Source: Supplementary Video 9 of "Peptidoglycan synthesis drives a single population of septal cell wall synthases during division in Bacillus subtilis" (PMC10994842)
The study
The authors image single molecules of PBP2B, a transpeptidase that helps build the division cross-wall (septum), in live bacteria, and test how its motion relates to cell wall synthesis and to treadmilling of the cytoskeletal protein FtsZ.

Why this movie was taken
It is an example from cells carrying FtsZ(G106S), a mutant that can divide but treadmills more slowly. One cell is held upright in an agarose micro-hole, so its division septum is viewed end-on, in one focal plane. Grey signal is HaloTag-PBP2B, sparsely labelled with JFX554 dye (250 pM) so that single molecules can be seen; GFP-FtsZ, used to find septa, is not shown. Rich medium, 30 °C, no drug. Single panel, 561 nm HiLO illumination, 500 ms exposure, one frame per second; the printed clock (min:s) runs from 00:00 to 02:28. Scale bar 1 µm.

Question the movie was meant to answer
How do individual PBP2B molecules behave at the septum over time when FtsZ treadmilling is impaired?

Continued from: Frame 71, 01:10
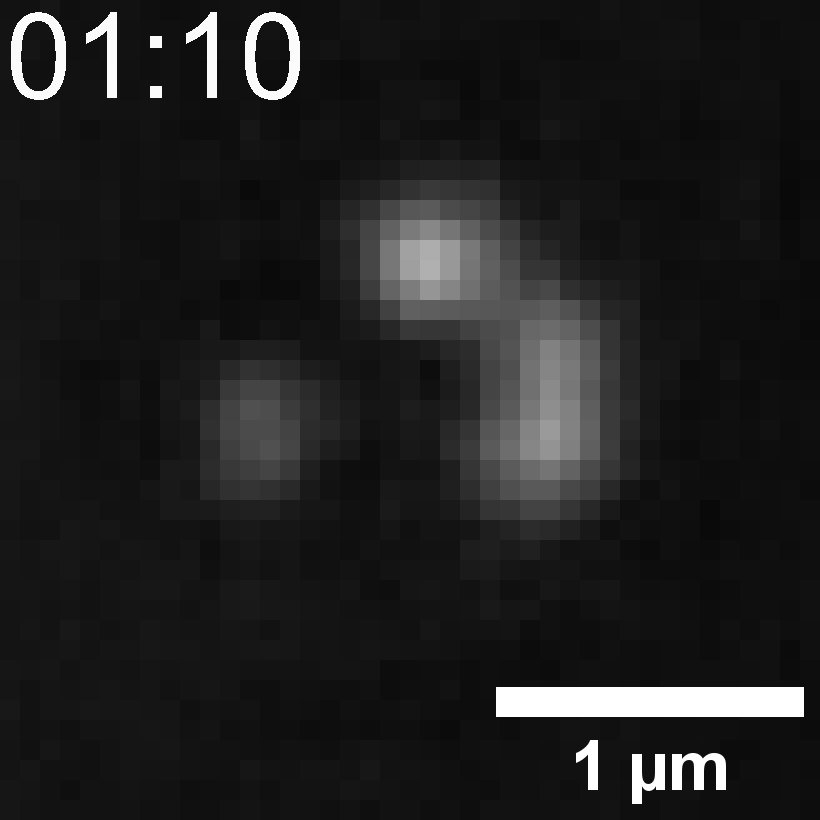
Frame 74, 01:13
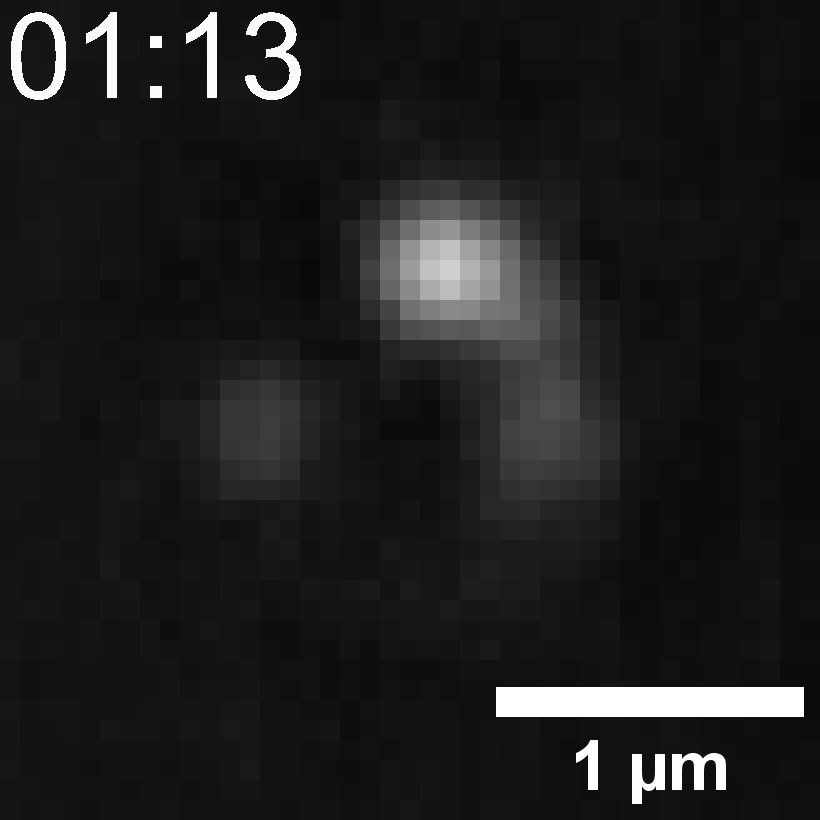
The extra PBP2B beside the trailing site does not stay there. The two peaks at that site merge into a band along the septum by 01:11. The band is dimmer and more even at 01:12, and by 01:13 roughly half the 01:10 peak signal is left, near the original site. A directed molecule should have kept a compact, advancing focus. This looks more like PBP2B wandering over a few hundred nanometres between weak captures, though bleaching or defocus could add to the dimming.

The brightest site gains signal at 01:13, just as the band fades, and broadens on the side facing it. A PBP2B may therefore have crossed the gap and been caught there. At roughly 0.4 µm in one or two seconds that would be membrane diffusion, not synthesis-driven motion, but separate loss and arrival would look alike. The site's apparent shift of about 40 nm could be the arriving signal rather than travel. The third site dims in place, probably still bound.

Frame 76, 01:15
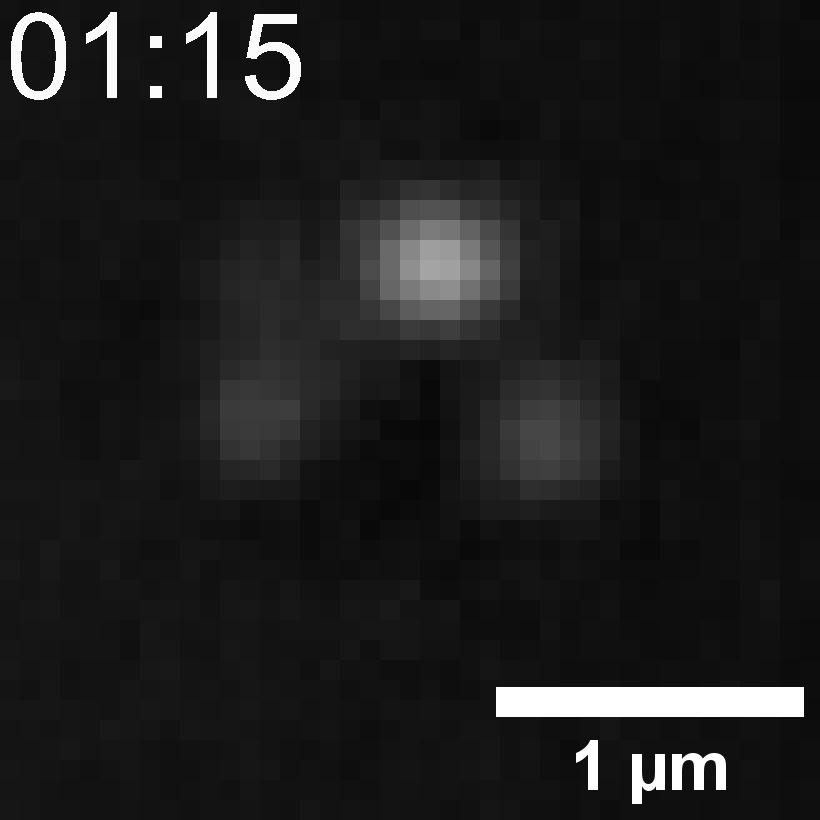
PBP2B is back to three discrete held populations, and the mobile molecule between two of them has not stayed. The bridge from the brightest site to the formerly banded one is mostly gone by 01:14. The banded site is still broad then but compact by 01:15, close to its original position. This fits one bound PBP2B remaining there while a second, loosely held one left.

The brightest site loses its shoulder and about a fifth of its peak signal by 01:15, so the capture I proposed at 01:13 was at most brief; the bridging molecule may simply have overlapped that site. Faint haze now links the brightest site to the third one, on the other side of the septum. The same PBP2B could have diffused past, but another molecule or out-of-focus signal would look alike. No site shifts by more than about a pixel, though two seconds is too short to exclude slow, synthesis-driven motion.

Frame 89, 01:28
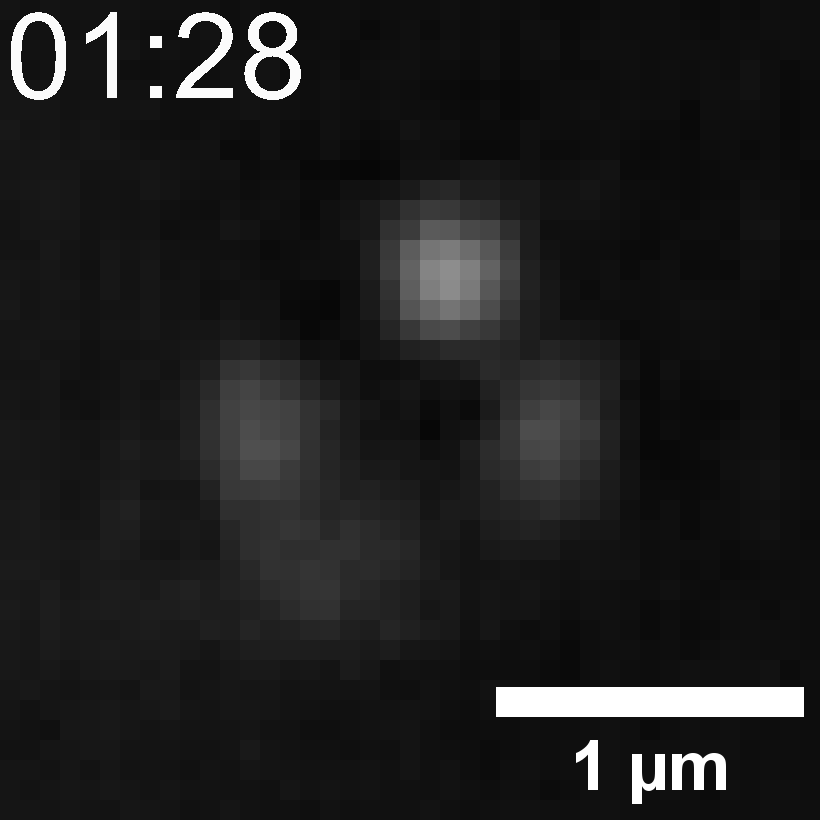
PBP2B still shows two behaviours: populations bound at three sites, plus probably a mobile molecule wandering the septal membrane between them. The haze beside the third site strengthens at 01:17 and is gone by 01:19, so that PBP2B lingered for a couple of seconds rather than simply passing.

The formerly banded site then brightens and by 01:22 extends into the wide gap separating it from the third site. Diffuse signal lies mid-gap at 01:24 and close to the third site at 01:26 to 01:28, as that site brightens and the first dims. If one molecule made this trip, it covered about 0.7 µm in four seconds, roughly 170 nm/s. With its blurred shape, that suggests diffusion with weak captures, not synthesis-driven motion or treadmilling, though separate molecules could look alike.

The brightest site creeps on in the same direction by about 40 to 50 nm in 13 s, between 3 and 4 nm/s, slower than before. The formerly banded site shows only about 20 nm of net shift, but the mobile molecule repeatedly distorts its position. Neither slowing can be assigned to FtsZ here.

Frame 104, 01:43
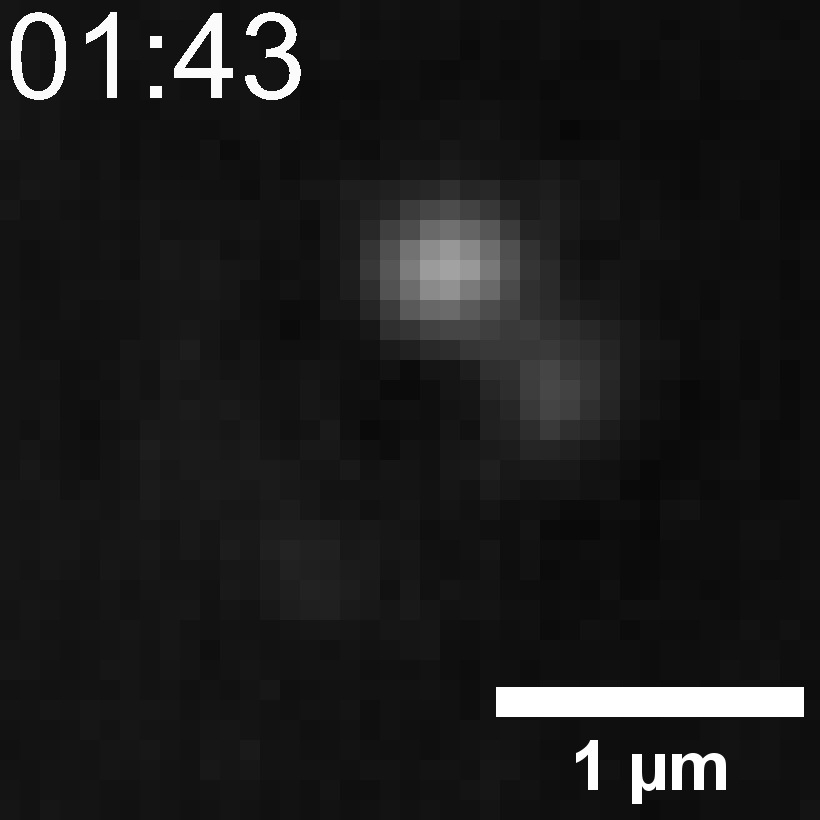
PBP2B now disappears from the third site after a burst of exchange, while the other two sites stay occupied. The diffuse signal beside the third site lies further into the gap by 01:30. It is gone by 01:33, as the formerly banded site brightens, so the mobile PBP2B may have turned back and been briefly caught there. That site dims by 01:36 as the third brightens and lengthens toward the gap, hinting at shuttling, though no molecule can be followed across.

The third site is compact and bright at 01:38, splits into two dim patches by 01:40, and leaves only faint signal in the gap at 01:43. This fits release of PBP2B into the membrane, perhaps with bleaching or defocus; its earlier reappearance warns against calling the site dismantled.

The formerly banded site shifts about 150 nm toward the brightest, roughly 10 nm/s, while the brightest has stopped advancing. Overlapping molecules could bias the early part, but from 01:37 to 01:43, when the site is compact and steady in signal, it still gains some 60 nm in the same direction. Slow synthesis-driven motion is therefore the better reading.

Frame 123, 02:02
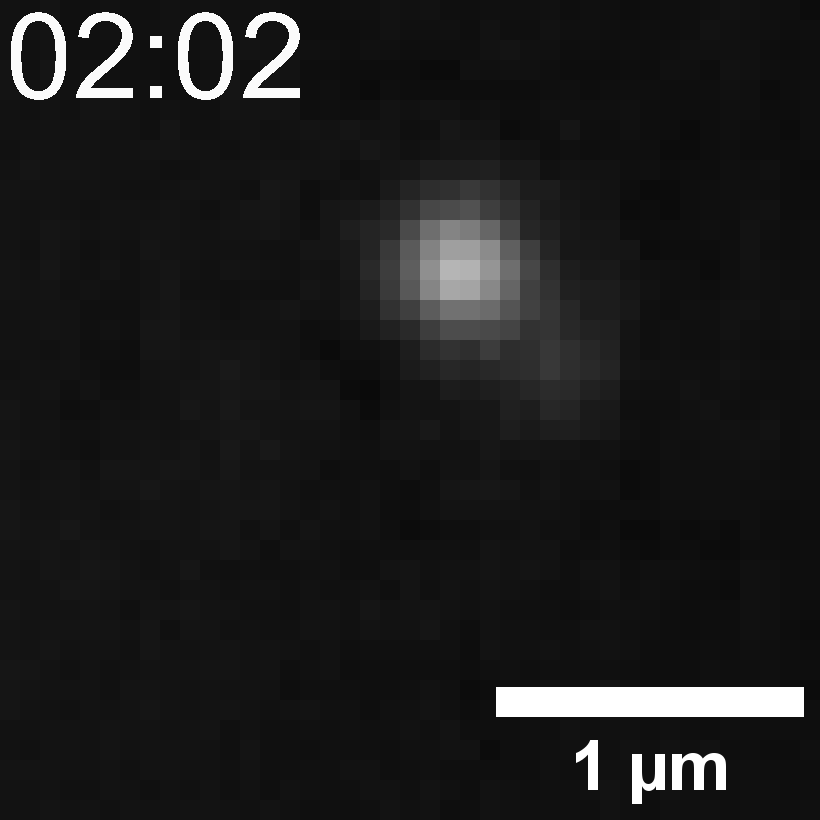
PBP2B comes back near the third septal site, but only as a mobile, repeatedly caught molecule. That side is dark until 01:49, holds diffuse signal at 01:50 and a compact focus at 01:51 and 01:52. At 01:53 the focus is gone and dim signal lies nearly half a micrometre away, beside the brightest site. An arc at 01:54 spans the return, and a compact focus re-forms by 01:55 to 01:57, somewhat on the wide-gap side of the old third site. It spreads into an arc more than half a micrometre long at 01:59, shifts into the gap by 02:00 and is dark by 02:02. One PBP2B diffusing through the membrane with captures of a few seconds explains this sequence well, far faster than synthesis-driven motion or treadmilling. Several molecules could look alike, and bleaching or defocus could explain the final loss.

The formerly banded site fades strongly after 01:56 yet keeps creeping toward its neighbour, about 80 nm in 19 s or 4 nm/s, slower than before 01:43 but in the same direction. The brightest site flickers and advances by only about 35 nm, so PBP2B there is bound and nearly stopped.

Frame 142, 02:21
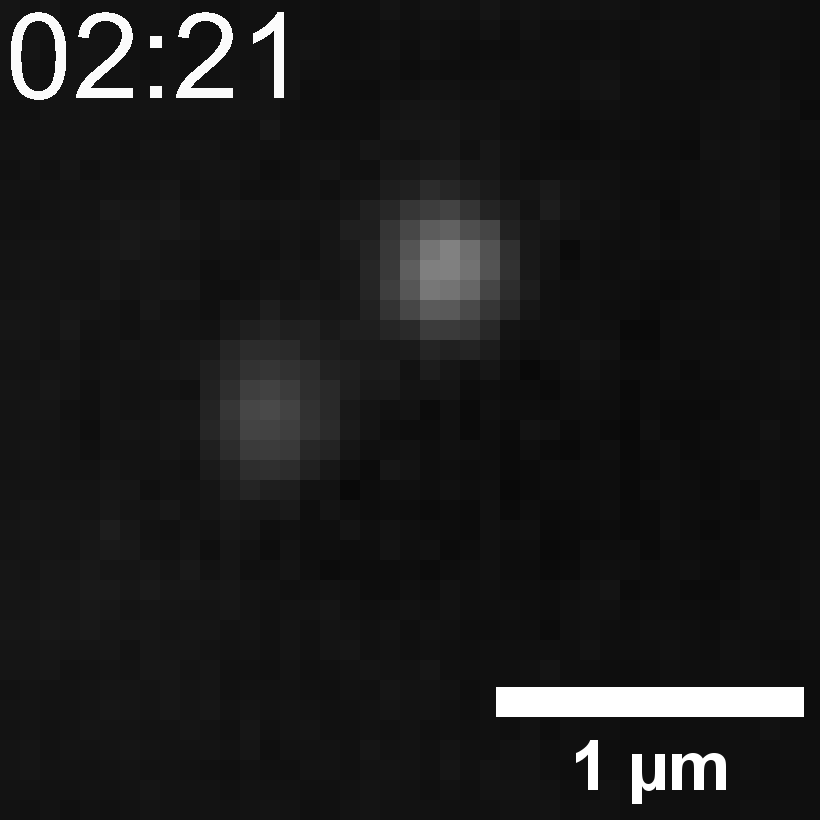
PBP2B is again held near the third septal site, so the loss at 02:02 was not final there. Faint signal at 02:04 becomes a dim focus by 02:05, with no track leading to it, and stays within about 50 nm until 02:21. Capture from the membrane fits, as does a molecule returning from a dark or out-of-focus spell. Repeated occupancy on this side strengthens the hint of a lasting binding site. At about 2 nm/s at most, this PBP2B is stationary or very slow beside the creeping populations seen earlier.

The formerly banded site's weak remnant advances perhaps 60 to 80 nm more toward the brightest site by 02:07, then stalls until 02:18 and is gone by 02:20. Blur from the brighter neighbour makes that last stretch less certain. The brightest site does not gain as it vanishes, so merging is unlikely; bleaching or unbinding fits better. The brightest site itself dims by roughly a third, unevenly, with a deep dip near 02:13, and slips back by some 50 nm. Flicker, focus or fewer emitting PBP2B molecules could each explain the dimming.

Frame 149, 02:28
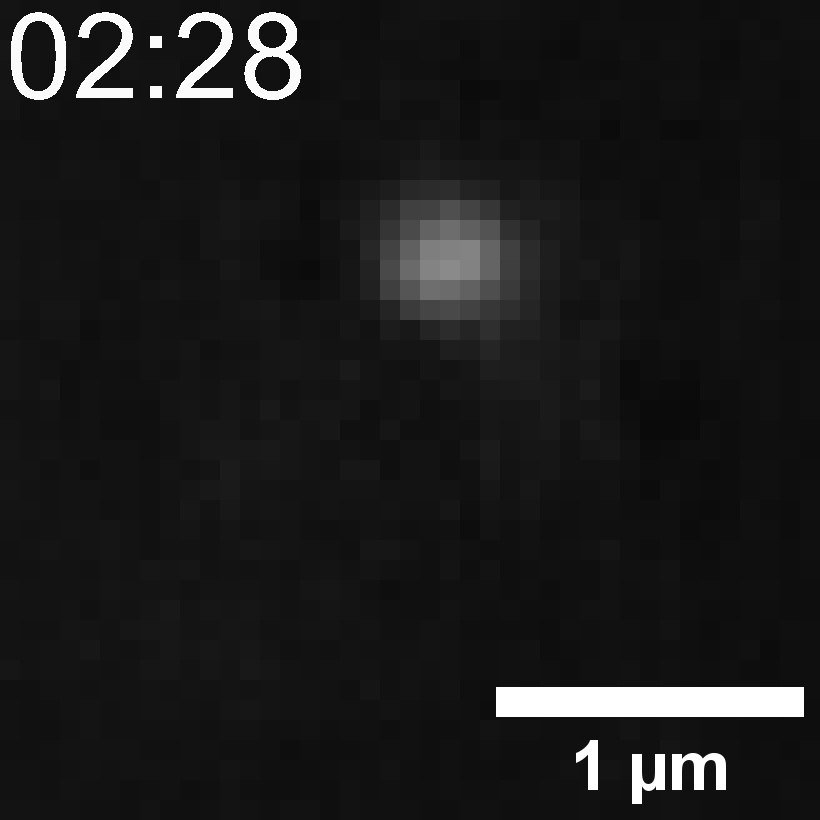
Only one PBP2B population remains visible as the movie ends. The third site keeps its signal until 02:23, drops to roughly half at 02:24 and is gone by 02:25, without moving along the wall. Two labelled molecules lost in turn, or one bleaching or unbinding during an exposure, would both fit. Its earlier returns mean the binding site itself may persist.

The brightest site gains signal from 02:23, peaks at 02:25 and falls back by 02:28. The rise begins before the third site fades and no signal bridges them, so transfer is unsupported. Flicker or a focus change may explain it.

That site shifts by no more than about 20 nm in these seven seconds, as it has hardly advanced since about 01:30. PBP2B at this septum showed three behaviours: slow creep along the wall at about 5 to 10 nm/s, near-stationary binding, and rapid excursions through the membrane. Movement therefore continues in an FtsZ(G106S) cell, but one cell without visible FtsZ cannot show what drives or limits it.

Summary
PBP2B, a membrane-anchored transpeptidase, crosslinks new peptidoglycan at the *Bacillus* septum while FtsZ treadmills on the cytoplasmic face. From 00:00, sparsely labelled PBP2B marks a circuit about 1 µm across, and by 00:10 three discrete populations remain bound. Diffuse arcs, as at 00:14, 00:52 and 01:28, suggest other molecules diffusing through the septal membrane with brief captures. The third site empties at 00:40, 01:43 and 02:02 but is reoccupied each time, until it goes dark at 02:25. The formerly banded site is gone by 02:20, leaving only the brightest.

Two of the three populations creep along the wall in opposite rotational senses, toward each other. Between 00:14 and 01:06 the brightest site moves about 260 nm and the formerly banded site about 320 nm. The brightest slows and stops near 01:30; the other continues to about 02:07, some 700 nm in all. The third site shows no net travel, and the ring as a whole drifts far less, so cell movement cannot explain this.

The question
With FtsZ treadmilling impaired, PBP2B here shows slow directional movement averaging about 5 nm/s (up to 10 nm/s), near-stationary binding, and fast diffusive excursions. Movement continues through losses of signal and while sites are dim and compact, so a slow processive track is the best reading, although exchange of overlapping molecules can distort short stretches. Companion movies give context, one cell each. With normal FtsZ, one PBP2B population runs at roughly 10 to 15 nm/s for long stretches and reverses, while its neighbour moves little. Another FtsZ(G106S) cell shows 4 to 6 nm/s. With penicillin G, bound PBP2B shifts by less than about 1 nm/s net over 80 s. This favours movement that needs wall synthesis and persists under slow treadmilling. Whether G106S slows it needs many cells: earlier *B. subtilis* work reported synthases slowing when treadmilling slowed [PMC10994846], and FtsZ is not visible here.

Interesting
1. Two PBP2B populations creep in opposite directions around one septum (00:14 to 01:06). Separate synthesis complexes may travel independently, though FtsZ filaments could also run both ways. I am confident of the displacement, less so of its cause. Track sparser labels together with FtsZ filaments in many mutant and normal-FtsZ cells, with and without a synthesis inhibitor.

2. PBP2B returns close to the same third site (00:42, 02:05, and less exactly at 01:51 to 01:57). A division complex or FtsZ cluster may persist there and recapture enzyme. Confidence is moderate to low, since blinking or defocus could mimic return. Two-colour imaging with FtsZ or FtsW, plus blinking controls on immobilised dye, would test it.

3. Diffuse PBP2B signal repeatedly crosses the same wide gap (00:14, 00:52, 01:22 to 01:31), where no lasting focus forms after 00:10. Diffusing molecules may lack capture sites there. Confidence is low: out-of-focus molecules could look similar. Use millisecond exposures to measure diffusion, and multi-plane imaging to exclude defocus.

